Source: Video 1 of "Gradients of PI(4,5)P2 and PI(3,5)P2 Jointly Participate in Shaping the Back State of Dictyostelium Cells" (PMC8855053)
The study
The authors tagged over 50 uncharacterised proteins containing pleckstrin homology (PH) domains with GFP in Dictyostelium discoideum, examined where each lies in the cell, and then studied one of them, Teep1, and how its location is controlled.

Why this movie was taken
It is part of the basic description of Teep1 in living cells. Wild-type (WT, Ax2-derived) vegetative cells expressing Teep1-GFP migrate randomly, with no applied chemoattractant gradient. Such cells make pseudopods, used for movement, and macropinocytic cups, used for bulk uptake of fluid. Green is Teep1-GFP, the only marker; there is no separate membrane or actin label. Single panel, fluorescence imaging on a Zeiss 880 microscope. One frame every 15 s, 11 frames, with a printed clock (min:s) from 00:00 to 02:30; played back at 6 frames per second. Scale bar 5 µm.

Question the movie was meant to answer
Where in the cell is Teep1-GFP found, and does its distribution change as the cell moves and changes shape?

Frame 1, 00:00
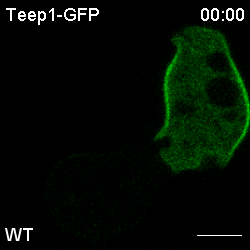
A vegetative Dictyostelium amoeba moves and feeds by rebuilding its actin cortex: pseudopods push it forward, and macropinocytic cups close around fluid. In other work, active Ras and PIP3 mark cups and pseudopods, while PTEN and myosin II favour the flanks and rear. PH domains often bind phosphoinositides, though many use other membrane cues, so Teep1 could read either kind of territory. The movie asks which one, and whether Teep1 redistributes as that territory shifts in a cell with no external gradient.

At the start, Teep1-GFP is divided between a cytosolic pool and the plasma membrane, and its membrane share is already polarised. It lines both long flanks of this roughly 16 µm cell, but fades to about cytosolic level at the broad, rounded end and at the ragged opposite end. That ragged end carries projections around indentations, probably open macropinocytic cups, and the rounded end may be a pseudopod; a single frame cannot show which is advancing. Cytosolic Teep1 still fills both ends, so the protein has access to them but is not enriched on their membrane. The dark interior areas are compartments that exclude Teep1, probably vacuoles, macropinosomes or the nucleus, with no bright rim. The neighbouring cell, barely visible, probably expresses very little Teep1-GFP.

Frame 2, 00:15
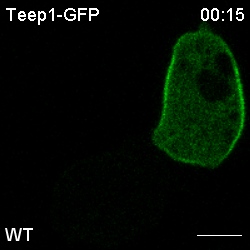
The cell has withdrawn or closed the projections at its ragged end, and Teep1 has moved onto the membrane that replaced them. The indentations are gone, and a smooth edge now carries a thin Teep1 line, fainter than on the flanks, where 15 s earlier there was only cytosolic signal. Teep1 exclusion therefore probably belongs to active protrusions or cups rather than to a fixed end of the cell. As Ras/PIP3 activity decays there, cytosolic Teep1 could bind within seconds, though flank membrane sliding in or a small focus change could contribute. No new vesicle is evident beneath this edge, so cup closure cannot be told from simple retraction.

The bulge at one corner of this end and the small projection at the opposite pole still lack a strong Teep1 line. That rounded pole has pulled back slightly and gained a weak rim, so the earlier suggestion that it was a pseudopod gets no support from this interval. The flanks keep their Teep1.

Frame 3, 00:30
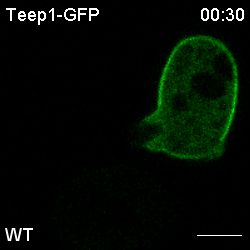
The cell has built what looks like a macropinocytic cup at the corner that was only bulging 15 s ago, and Teep1 draws no line along its inner face. Two lips now flank an indentation roughly 2-3 µm across. Teep1 fills their cytoplasm, and the flank's strong line weakens where the upper lip begins but still runs thinly along that lip's outer side. Faint signal in the hollow is probably cup wall slightly out of focus. At the other corner, a small new bulge lacks a strong line, which stops abruptly at its base. Such borders suggest a local membrane state, probably active Ras/PIP3, that prevents binding, rather than simple dilution by protrusion.

The opposite pole shows the converse: it has lost its small projection, drawn in and smoothed, and Teep1 now lines it continuously. It is therefore behaving as a quiescent or rear region, not the pseudopod first suggested. Teep1 thus redistributes as active territory shifts.

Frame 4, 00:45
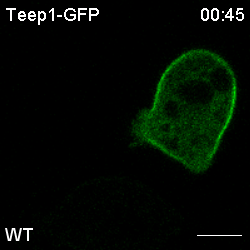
The cell is now moving toward its two active corners: its rounded pole has drawn in by about 1.5 µm while the small bulge at the far corner has grown into a blunt pseudopod. This makes the pole the working rear, and Teep1 still lines it continuously. Cytosolic Teep1 fills the pseudopod, but the strong flank line ends near its base, so the exclusion has persisted through its growth.

At the other corner, the open cup has given way to a diffuse, ruffled protrusion, again without a membrane line. It may have closed, collapsed or tilted out of the focal plane. A small dark vacuole just inside could be a new macropinosome, but it is much smaller than the hollow was, and no closure was caught.

Between these protrusions, the membrane has straightened and carries a clearer Teep1 line. Teep1 can therefore occupy quiescent membrane at the leading end too, which argues for local exclusion by each protrusion rather than a simple front-to-rear gradient.

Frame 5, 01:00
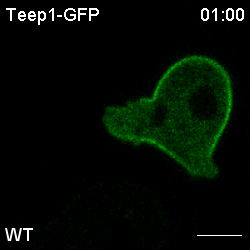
The cell has put most of its protrusive effort into the corner that held the cup. That diffuse ruffle has become a broad pseudopod, its tip advancing about 3 µm in 15 s, probably driven by branched actin assembly. Cytosolic Teep1 fills it evenly, but its tip and upper margin have no strong membrane line. The other protrusion has only widened and bent, and it also remains unlined.

The active domain has also spread sideways: the notch where the flank's Teep1 line stops now lies about 1 µm farther toward the rear. Teep1 has probably dissociated there as Ras/PIP3 activity invaded the flank, although membrane drawn into the pseudopod could contribute. On the pseudopod's lower side the line fades gradually instead, perhaps marking a less active margin.

The rear has moved up by nearly 1 µm and, like the now concave membrane between protrusions, keeps its Teep1. The dark vacuole now at the pseudopod's base, nearly 2 µm across, was already inside the cell at 00:30 while the cup was open, so it is not a product of that cup. The smaller vacuole suspected as a macropinosome can no longer be identified, so cup closure remains unsupported.

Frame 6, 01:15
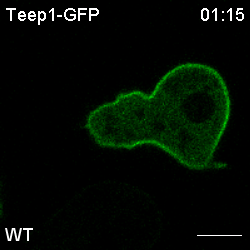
The cell's active territory has shrunk sharply at both protrusions, and Teep1 has reoccupied almost its whole margin. The large pseudopod's upper edge and most of its tip, unlined 15 s ago, now carry a Teep1 line that continues past the notch where it used to stop. Only the lower part of the tip stays fainter. Binding from the cytosol as Ras/PIP3 activity falls probably explains this best, since several micrometres of membrane filled within one interval, but 15 s is too long to exclude spread along the membrane from the flank.

The tip still gained nearly 2 µm, less than before, so Teep1 now coats membrane that advanced within the last 15 s. Either Teep1 can bind membrane that is still moving forward slowly, or the tip stopped first and was then lined; one interval cannot separate these. The fainter lower tip may be what is left of the active front.

The smaller protrusion has retracted, leaving a thin process, probably a retraction fibre, and Teep1 lines most of the rounded corner. The rear has followed by about 1 µm and stays lined.

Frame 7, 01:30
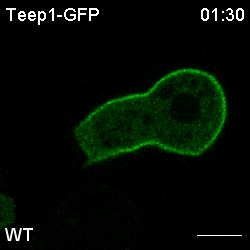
The cell keeps its direction but steers its front toward one side, and Teep1 is almost gone from the face that now leads. The pseudopod's lower tip, the faintest stretch 15 s ago, has pushed out by roughly 1.5-2 µm, while the lined upper part of the same tip has hardly moved. The advancing part is now a flat face about 3-4 µm wide between two pointed corners. Cytosolic Teep1 fills the pseudopod up to this face, but the membrane there has no distinct line, while both flanks keep theirs almost to the corners. Ras/PIP3 activity has probably persisted or revived in the lower tip, preventing Teep1 from binding there, and stayed low in the upper tip.

The rear lobe keeps consolidating: the corner that carried the smaller protrusion has drawn in by about 1.5 µm, its thin process is gone, and Teep1 lines the whole lobe continuously. The large dark compartment, perhaps the nucleus, has shifted nearly 2 µm toward the front.

A second expressing cell is entering the field, its advancing edge also without a clear Teep1 line.

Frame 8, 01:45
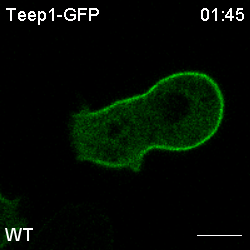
The cell has strengthened the same front: the unlined face has held for a second interval and widened from about 3-4 µm to 5 µm. The leading edge is now diffuse and ruffled, with cytosolic Teep1 behind it but no membrane line. It has advanced only about 0.5-1 µm, so the active domain has mostly spread sideways. The loss of Teep1 from this face was therefore not a brief flicker.

A second, smaller protrusion has emerged from the lower flank, which was continuously lined 15 s ago. The Teep1 line fades at its tip and base but persists between it and the main front. Ras/PIP3 activity has probably ignited independently there and released Teep1 locally, although a ruffle tilted out of focus could also blur the line.

The rear has lost its remaining corner and rounded up, still evenly lined, while the probable nucleus has moved another 1 µm forward. Myosin II contraction may be driving this, but it is not visible here.

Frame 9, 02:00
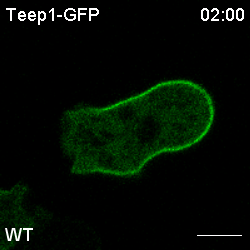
The cell keeps its direction and widens the front, while its side protrusion has failed and Teep1 has reclaimed that membrane. The small flank projection is gone; a smooth shoulder now carries a continuous Teep1 line across its former tip and base. This repeats the earlier pattern: active membrane loses Teep1, and membrane that goes quiet regains it within about 15 s, probably by binding from the cytosol.

The leading edge has advanced about 1 µm and broadened to about 7 µm, still without a distinct line. On both flanks the strong line ends within about 0.5 µm of where it ended before, so the unlined zone has grown mainly by adding membrane ahead of a nearly fixed border, with little sign that Teep1 was stripped from the flanks. Ras/PIP3 activity may be confined between these borders. A shallow notch beside the lower corner could separate two pseudopods or begin a cup.

The rear, evenly lined, has followed by about 1 µm. The probable nucleus appears nearly 4 µm farther forward and looks smaller. If it is the same compartment, cytoplasm may be flowing toward the front; it may also have left the focal plane, leaving another compartment in view.

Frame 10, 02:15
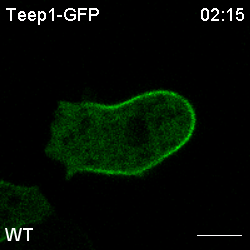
The cell is now translocating as a whole. Its Teep1-lined rear has drawn in by about 2 µm, roughly twice the previous step, while the front has gained 1-2 µm, so cell length barely changes. Myosin II contraction probably helps pull up the rear, but Teep1's presence there does not show that it drives this. The waist on the lower flank has straightened without any break in its line.

The broad face still lacks a distinct Teep1 line and has kept widening, from about 7 to 8.5 µm between its corners, so the active domain is still spreading. On the upper flank the strong line ends close to where it did before, and a thinner line reaches slightly farther forward, too little to show rebinding. The lower corner has shrunk to a short spike as a new point advances beside it, and the notch has opened out, giving no support for a cup.

The probable nucleus moved only a little over 1 µm, somewhat less than the cell, which weakens the suggestion of forward cytoplasmic flow.

The second cell shows the same pattern: an unlined advancing edge and a hint of a line along its lower flank.

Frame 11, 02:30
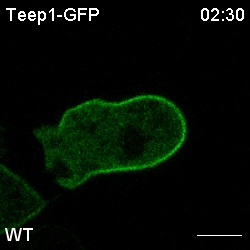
The cell has concentrated its active front into a smaller region, and Teep1 has taken back the part that went quiet. The upper front corner has withdrawn by more than 1 µm into a smooth shoulder, and its strong line now curves onto what was the leading face. It stops at a notch where a still unlined protrusion has advanced by about 2 µm. Retreat with relining and advance without it thus sit side by side on one front.

At the lower corner, a curved lip now partly encloses a dark hollow about 2 µm wide, probably a macropinocytic cup. The flank's Teep1 line continues onto the lip's outer side and weakens toward its end, where the two faces of this thin fold look much alike. The wall of the hollow facing the cell body carries no line. Closure is not seen.

The lined rear has followed by about 1 µm. In the second cell, the advancing edge has pulled back to a point and gained thin Teep1 lines, so the same switch occurs there. Across the movie, Teep1 tracks quiescent membrane, wherever on the cell that lies; Ras/PIP3 involvement remains inferred.

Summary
Teep1 exchanges between the cytosol and the plasma membrane, and it occupies membrane that is not protruding actively. At 00:00 it lines both flanks but neither end. By 00:45 one end has drawn in, become the rear and gained a continuous line, while the pseudopod and the ruffle (a cup at 00:30) lack a strong line. The ruffle grows into a large pseudopod by 01:00. By 01:15 this has slowed, and Teep1 covers nearly the whole cell, faintest on the lower part of the pseudopod's tip.

The cell never reverses: that pseudopod's end leads and the same lined lobe trails from 01:00 to the finish. At 01:30 the faint lower tip pushes on while the lined upper tip stands still. The leading face is unlined and widens from about 3-4 µm to 8.5 µm at 02:15. A side protrusion weakens the line at 01:45 and is relined at 02:00. By 02:30 one front corner has withdrawn and been relined, beside an unlined protrusion and a probable cup. Active Ras/PIP3 plausibly excludes Teep1, but neither is imaged.

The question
Teep1-GFP is found in the cytosol and on the plasma membrane of the flanks, the rear and quiescent stretches between protrusions. It has no distinct line on active pseudopods or the inner face of probable cups. Its distribution does change, usually within one 15 s interval. The rear gains Teep1 between 00:00 and 00:30, the large pseudopod between 01:00 and 01:15, and the former front corner by 02:30; the leading face loses it between 01:15 and 01:45.

The movie answers the question clearly for location and change, but only partly for cups, because no closure is caught. Essentially one cell is followed, and without a membrane marker, sloping ruffles could hide weak binding. It does not identify the mechanism.

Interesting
1. Teep1 coats most of a recently advanced tip at 01:15; then the lined part stands still while the faint part advances 1.5-2 µm. Teep1 may mark where a front has just switched off. The link is only moderately sure, from one event. In the same study's Video S4, cAMP strips Teep1 from a latrunculin-treated round cell within 6 s, and most of its membrane line is back by 30 s, so signalling can control binding without new protrusion. Ras patches in other Dictyostelium cells last only about 16-24 s (PMC7465517), so image Teep1 with a Ras-GTP or PIP3 reporter every second.

2. Teep1's line ends sharply at notches beside protrusions (00:45, 02:30), and between 01:45 and 02:00 this border stays nearly fixed while the front advances beyond it. A local membrane state probably limits binding. I am moderately sure of the boundary, less of the cups: in other work a PIP3 domain lines the cup almost to its lip (PMC7614961), but here the lip is too thin to separate its faces. Use a membrane marker with 3D imaging, FRAP, and PI3K inhibition or PTEN loss.

3. The dark compartment, perhaps the nucleus, moves about 6 µm between 01:15 and 02:00, while the rear edge moves about 2 µm. Nearly 4 µm of this falls in one interval, when it also looks smaller. Forward flow or rear contraction could carry it. Confidence is low, since it might not be the same compartment, and a contractile vacuole is possible; test with nuclear, vacuole and myosin II markers.

